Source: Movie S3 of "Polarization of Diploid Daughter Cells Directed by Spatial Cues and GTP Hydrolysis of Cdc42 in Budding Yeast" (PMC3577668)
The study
The authors combine live-cell imaging and mathematical modelling to ask how daughter cells of a/α diploid Saccharomyces cerevisiae choose where to polarize and place their first bud, relative to the previous division site.

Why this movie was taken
It shows living a/α diploid cells lacking both copies of RGA1, which encodes a GTPase activating protein for Cdc42; wild-type cells were filmed in the same way for comparison. It is one of two movies of this genotype. The two halves are the two channels of the same field, in greyscale. Left: Gic2-PBD-RFP (tdTomato), a reporter for Cdc42-GTP, the active form. Right: Cdc3-GFP, a septin, used as a marker for the timing and site of cytokinesis. Images are maximum projections of spinning-disk confocal sections (0.4-0.5 µm apart), taken every 2 min at 23-24 °C; 24 frames. No clock or scale bar is printed.

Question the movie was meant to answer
Without Rga1, where is Cdc42-GTP in the bud and daughter cell before, during and after cytokinesis, and does its position change?

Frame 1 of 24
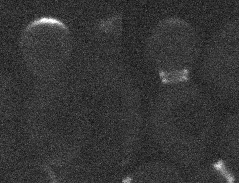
A diploid yeast cell carrying a large bud is still before cytokinesis, and its active Cdc42 is concentrated at the bud's far end. The Gic2-PBD reporter forms a cortical crescent, strongest at the apex and fading along the flanks, with no clear enrichment at the neck. The mother, below the bud, is barely visible. Cdc3 marks the neck as one broad collar with bright corners, which fits an hourglass or one near splitting; two separate rings are not clearly resolved. The neighbour's septin bar shows another neck.

Cdc42 is a GTPase switch: the exchange factor Cdc24 loads it with GTP, and GAPs such as Rga1 promote hydrolysis. Clustered Cdc42-GTP directs actin and secretion, so the tip crescent probably marks where growth is, or recently was, focused. In other work, a/α daughters usually bud first at the pole opposite their birth site, guided by cortical landmarks acting through Rsr1, while Rga1 at the division site keeps Cdc42 from being activated there; without it, cells can bud within the old site.

The tip can therefore still polarize without Rga1. The test is whether active Cdc42 stays there or appears at the division site once the septins split.

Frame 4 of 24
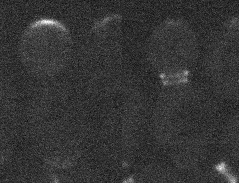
The cell enters cytokinesis while its active Cdc42 stays at the bud tip. By 6 min the filled Cdc3 collar has become two lines with a weaker zone between them, and it has lost about a fifth of its Cdc3, whereas the neighbour's unsplit collar loses far less. In other work, septins split from an hourglass into a double ring at the onset of cytokinesis, with a net loss of 20–30% (PMC8656427), so this is probably that transition, although the gap is shallow and the exact frame uncertain.

The apical Cdc42-GTP crescent keeps its place and is only somewhat weaker in the latest frame, and tip and neck stay the same distance apart, so the bud is not lengthening. The neck still lacks Gic2-PBD enrichment. The wild-type cell filmed the same way loses its tip crescent for about four minutes as its septins split, so failure to clear the tip may be one effect of losing Rga1 here.

The mother shows a faint Gic2-PBD arc along her own far pole, and the upper neighbour's patch sharpens into a similar arc; both probably mark local Cdc42 activation at possible bud sites.

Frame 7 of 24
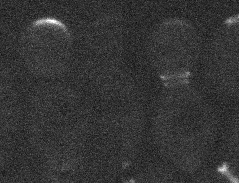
The bud keeps its Cdc42 active at the tip for another six minutes. The Gic2-PBD crescent holds steady at about four-fifths of its opening amount, so the small earlier fall was not the start of dispersal. Activation is probably being sustained there by continuous GTP loading, since Cdc42 and its effectors turn over quickly at the cortex. The neck still shows no lasting enrichment, even without Rga1.

The split collar keeps coming apart: Cdc3 there falls by about a third, and the mother-side line fades faster than the bud-side line. The neighbour's unsplit collar stays bright, so bleaching does not explain the loss. In other work the mother's side of the septin double ring is also preferentially lost (PMC8656427).

Two other sites change too. The upper neighbour's Cdc42-GTP arc steadily fades while Cdc3 builds up in the same place, as expected where Cdc42 recruits septins to a new bud site and septins, with Cdc42 GAPs, then damp its activity (PMC3730058); other GAPs could act here without Rga1. The mother's arc at her far pole persists but weakens slightly, with no Cdc3 there yet.

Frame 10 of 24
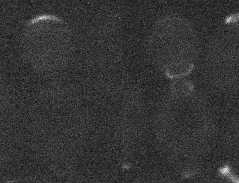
The daughter separates from her mother abruptly, within one two-minute step halfway through this interval. The paired Cdc3 lines pull apart: the daughter keeps a curved arc bowing toward the mother, while the mother keeps a much fainter patch. Probably enzymes made under daughter-specific control, such as the chitinase Cts1, have weakened the septum, and turgor then bulges the freed daughter surface. By now more than half of the neck's Cdc3 has gone, most of it before the cells parted.

Active Cdc42 remains at the daughter's distal pole through separation, but the Gic2-PBD crescent drops to less than half its previous amount by the last frame. This may be partial dispersal, though the daughter also shifted and may have tilted. The division site shows no clear enrichment, so losing Rga1 has not produced repolarization there.

A small Cdc3 patch appears at the mother's far pole, where her own Gic2-PBD arc had been and is now nearly gone. The order matches the upper neighbour's: Cdc42-GTP first, septins as it fades. The mother is therefore probably setting up a new bud site as her daughter leaves.

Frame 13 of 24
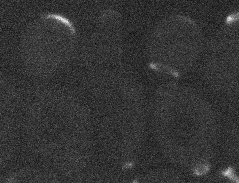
The daughter keeps her distal Cdc42 axis after separation. The Gic2-PBD crescent brightens again to about two-thirds of its pre-separation amount, so any dispersal was partial and brief. The crescent and the old septin structure both swing by about 25 degrees in the same direction in one two-minute step, and stay on opposite sides of the daughter. The freed cell therefore pivoted, rather than active Cdc42 travelling along her cortex. Her septin arc now looks like a bar with bright ends, as expected for a ring seen more edge-on. The division site still shows no clear Gic2-PBD enrichment despite the loss of Rga1.

The faint arc in the Cdc3 channel under the crescent is not a new septin ring: it was equally strong when the bud was still attached and moves with the Gic2-PBD crescent, so bleed-through explains it best.

The mother loses her old septin remnant as the Cdc3 patch at her far pole grows into a ring-like structure, so she is probably assembling a new bud site there ahead of her daughter. The upper neighbour's Gic2-PBD, gone for several frames, reappears beside its septins.

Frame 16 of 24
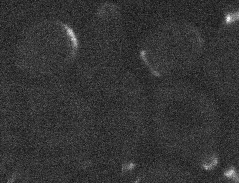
The daughter pivots again while keeping her polarity axis intact. For four minutes little moves; then, within the last two-minute step, the Gic2-PBD crescent and the old septin bar turn by about 30 degrees in the same direction, remaining on opposite sides of the cell. That shared turn favours rotation of the whole cell, probably as the remaining wall contact yields, over active Cdc42 migrating along the cortex.

Active Cdc42 stays distal, and the division site still lacks clear Gic2-PBD even though old septins persist there. Loss of Rga1 therefore has not forced repolarization to this site so far; landmarks or positive feedback probably sustain the distal cluster. The faint arc in the Cdc3 channel turns with the crescent and does not build up, as bleed-through would, so there is still no sign of a new septin ring in the daughter.

The ring-like Cdc3 structure at the mother's far pole shifts during the same step while a neighbour's septins stay put, consistent with it being hers. The upper neighbour's Gic2-PBD patch rounds up beside its septins, probably as a small bud emerges.

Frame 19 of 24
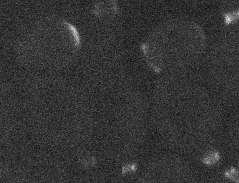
The daughter keeps her active Cdc42 distal, while a neighbour provides a reference for cytokinesis. In the last step, the neighbour's bone-shaped Cdc3 collar resolves into two lines and loses about a fifth of its signal, which fits the hourglass-to-double-ring transition inferred earlier for this daughter's own neck.

Her old septin bar, already much depleted, dims and brightens from frame to frame and is best kept at its ends; the interior does not brighten, so released subunits cannot be followed. The Gic2-PBD crescent loses some of its trailing flank in the last frame, but by no more than its usual fluctuation, so it is not clearly focusing. The division site still shows no Gic2-PBD enrichment, so septin loss has not been followed by repolarization there.

The mother's far-pole Cdc3 changes from an open ring toward a more filled band, and a faint rounded Gic2-PBD patch now matches its position. Cdc42-GTP has thus returned where her earlier arc gave way to septins, which supports an emerging bud. The upper neighbour's Gic2-PBD patch widens beside its bright septins, consistent with a growing bud.

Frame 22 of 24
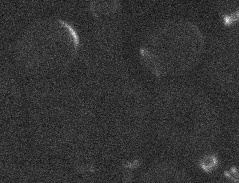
The daughter keeps her active Cdc42 at the distal pole while her old septin ring dwindles. The Gic2-PBD crescent varies only slightly in length and remains a broad cluster. The old Cdc3 bar loses about a third of its signal in these six minutes, unevenly, persisting best at one end. Crescent and bar hardly turn, so the daughter has stopped pivoting. Even as the septins dwindle, the division site shows no Gic2-PBD enrichment, and no Cdc3 accumulates at the distal pole beyond the faint arc expected from bleed-through.

The mother's far-pole Cdc3 opens from a two-lobed band into a hollow ring within one two-minute step, shifting as it does so. Tilting of an existing ring probably explains this better than rapid assembly, and weakens my earlier reading of band formation as maturation. Her matching Gic2-PBD patch shrinks to a small spot, through either reduced Cdc42 activity or changed focus.

The upper neighbour's Gic2-PBD spreads into a dimmer outline beside stable septins, consistent with an enlarging bud.

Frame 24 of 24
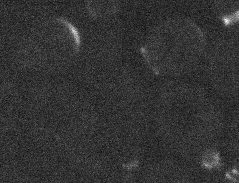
The daughter ends the movie still polarized away from her birth site, about half an hour after separating from her mother. Her Gic2-PBD crescent stays bright and broad and does not tighten into a small focus, so she has not visibly started a bud. The division site remains without Gic2-PBD enrichment. In this cell, losing Rga1 did not make active Cdc42 switch to the old site; distal landmarks such as Bud8, acting through Rsr1, probably help hold it, with positive feedback. The other daughter filmed without Rga1 does the opposite, moving her Cdc42-GTP from tip to neck just before her septins split and keeping it there, so the mutation permits both outcomes. Two cells cannot show how often each happens, and later budding is not recorded.

Her old Cdc3 structure narrows from a fuzzy band to a thin, continuous line with brighter ends at an unchanged total, so this step is probably tilt rather than loss. The faint distal arc stands out slightly more only because the cell interior has dimmed; no new septin ring has formed.

The mother's far-pole ring fills in again, probably another tilt, and her Gic2-PBD patch is now undetectable.

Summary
Cdc42-GTP, maintained by GTP loading and positive feedback, marks where a yeast cell directs growth; septins mark its necks and division sites. At 0 min, the large bud concentrates Gic2-PBD at its tip, opposite a filled Cdc3 collar. By about 6 min the collar has become two lines with a fifth of its Cdc3 lost, probably the septin split that accompanies cytokinesis, yet the crescent stays at the tip. At 14–16 min the daughter separates abruptly; by then the neck has lost more than half its Cdc3, while the crescent dips to under half and partly recovers. At 20–22 and 28–30 min she pivots by about 25 and 30 degrees: crescent and remnant turn together, so active Cdc42 stays distal. She ends with a broad crescent, no visible bud and no new septin ring; the faint arc in the Cdc3 channel under the crescent is present from the start and is best explained by bleed-through.

The mother shows a Gic2-PBD arc at her far pole that fades by about 16 min as Cdc3 appears there, forming a ring-like structure by 24 min; a faint Gic2-PBD patch returns around 36 min, probably at a new bud. The upper neighbour passes through the same sequence and grows a bud. Another neighbour's collar splits at about 36 min.

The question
In this rga1 mutant daughter, Cdc42-GTP occupies the bud tip before and during the probable septin split, and the same distal pole through and after separation. Its location on screen changes, but its position relative to the old septins does not, which shows whole-cell rotation rather than relocation. No Gic2-PBD enrichment is seen at the division site. Two comparisons filmed the same way give this meaning. The wild-type daughter loses her tip crescent for about four minutes around the septin split and then rebuilds it distally. The other rga1 daughter moves Cdc42-GTP from tip to neck just before the split and keeps it there; in other work, rga1 mutants also accumulate active Cdc42 at the neck (PMC3582507). So loss of Rga1 permits activity at the division site but does not compel it, and here the unusual feature is persistence at the tip through division, which suggests that Rga1 may also help to clear the bud tip. The split is dated only approximately; weak or brief signal could be missed; no first bud forms; and single cells give no frequency.

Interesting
1. The daughter never visibly clears her tip cluster, so her polarity may be carried over between cycles rather than rebuilt. Rga1 may normally help switch Cdc42 off at the tip, with Bud8 favouring the same pole. I am confident of the persistence, not of the cause. Counting wild-type, rga1 and rga1 bud8 daughters that clear the tip at the split would test it; a tip-tethered GAP should restore clearing.

2. The old septins dwindle mainly before separation, and the mother's side goes first, gone by about 22 min, whereas the daughter's lasts to 46 min. Preferential loss of the mother's side is known from other work (PMC8656427). The mother may recycle subunits into her new ring, which appears as the old one vanishes. I am confident of the asymmetry, less of recycling. Photoconvertible Cdc3 could trace reuse; Whi5 would time G1.

3. In both the mother and the upper neighbour, a Cdc42-GTP arc fades as septins arrive, and Gic2-PBD later returns as a rounded patch. This fits septin- and GAP-dependent negative feedback at new bud sites (PMC3730058), here working without Rga1, perhaps through Rga2, Bem2 or Bem3. My confidence is moderate, because both signals are faint and focus shifts contribute. Full z-stacks with a membrane marker, in cells lacking each remaining GAP, would test this.

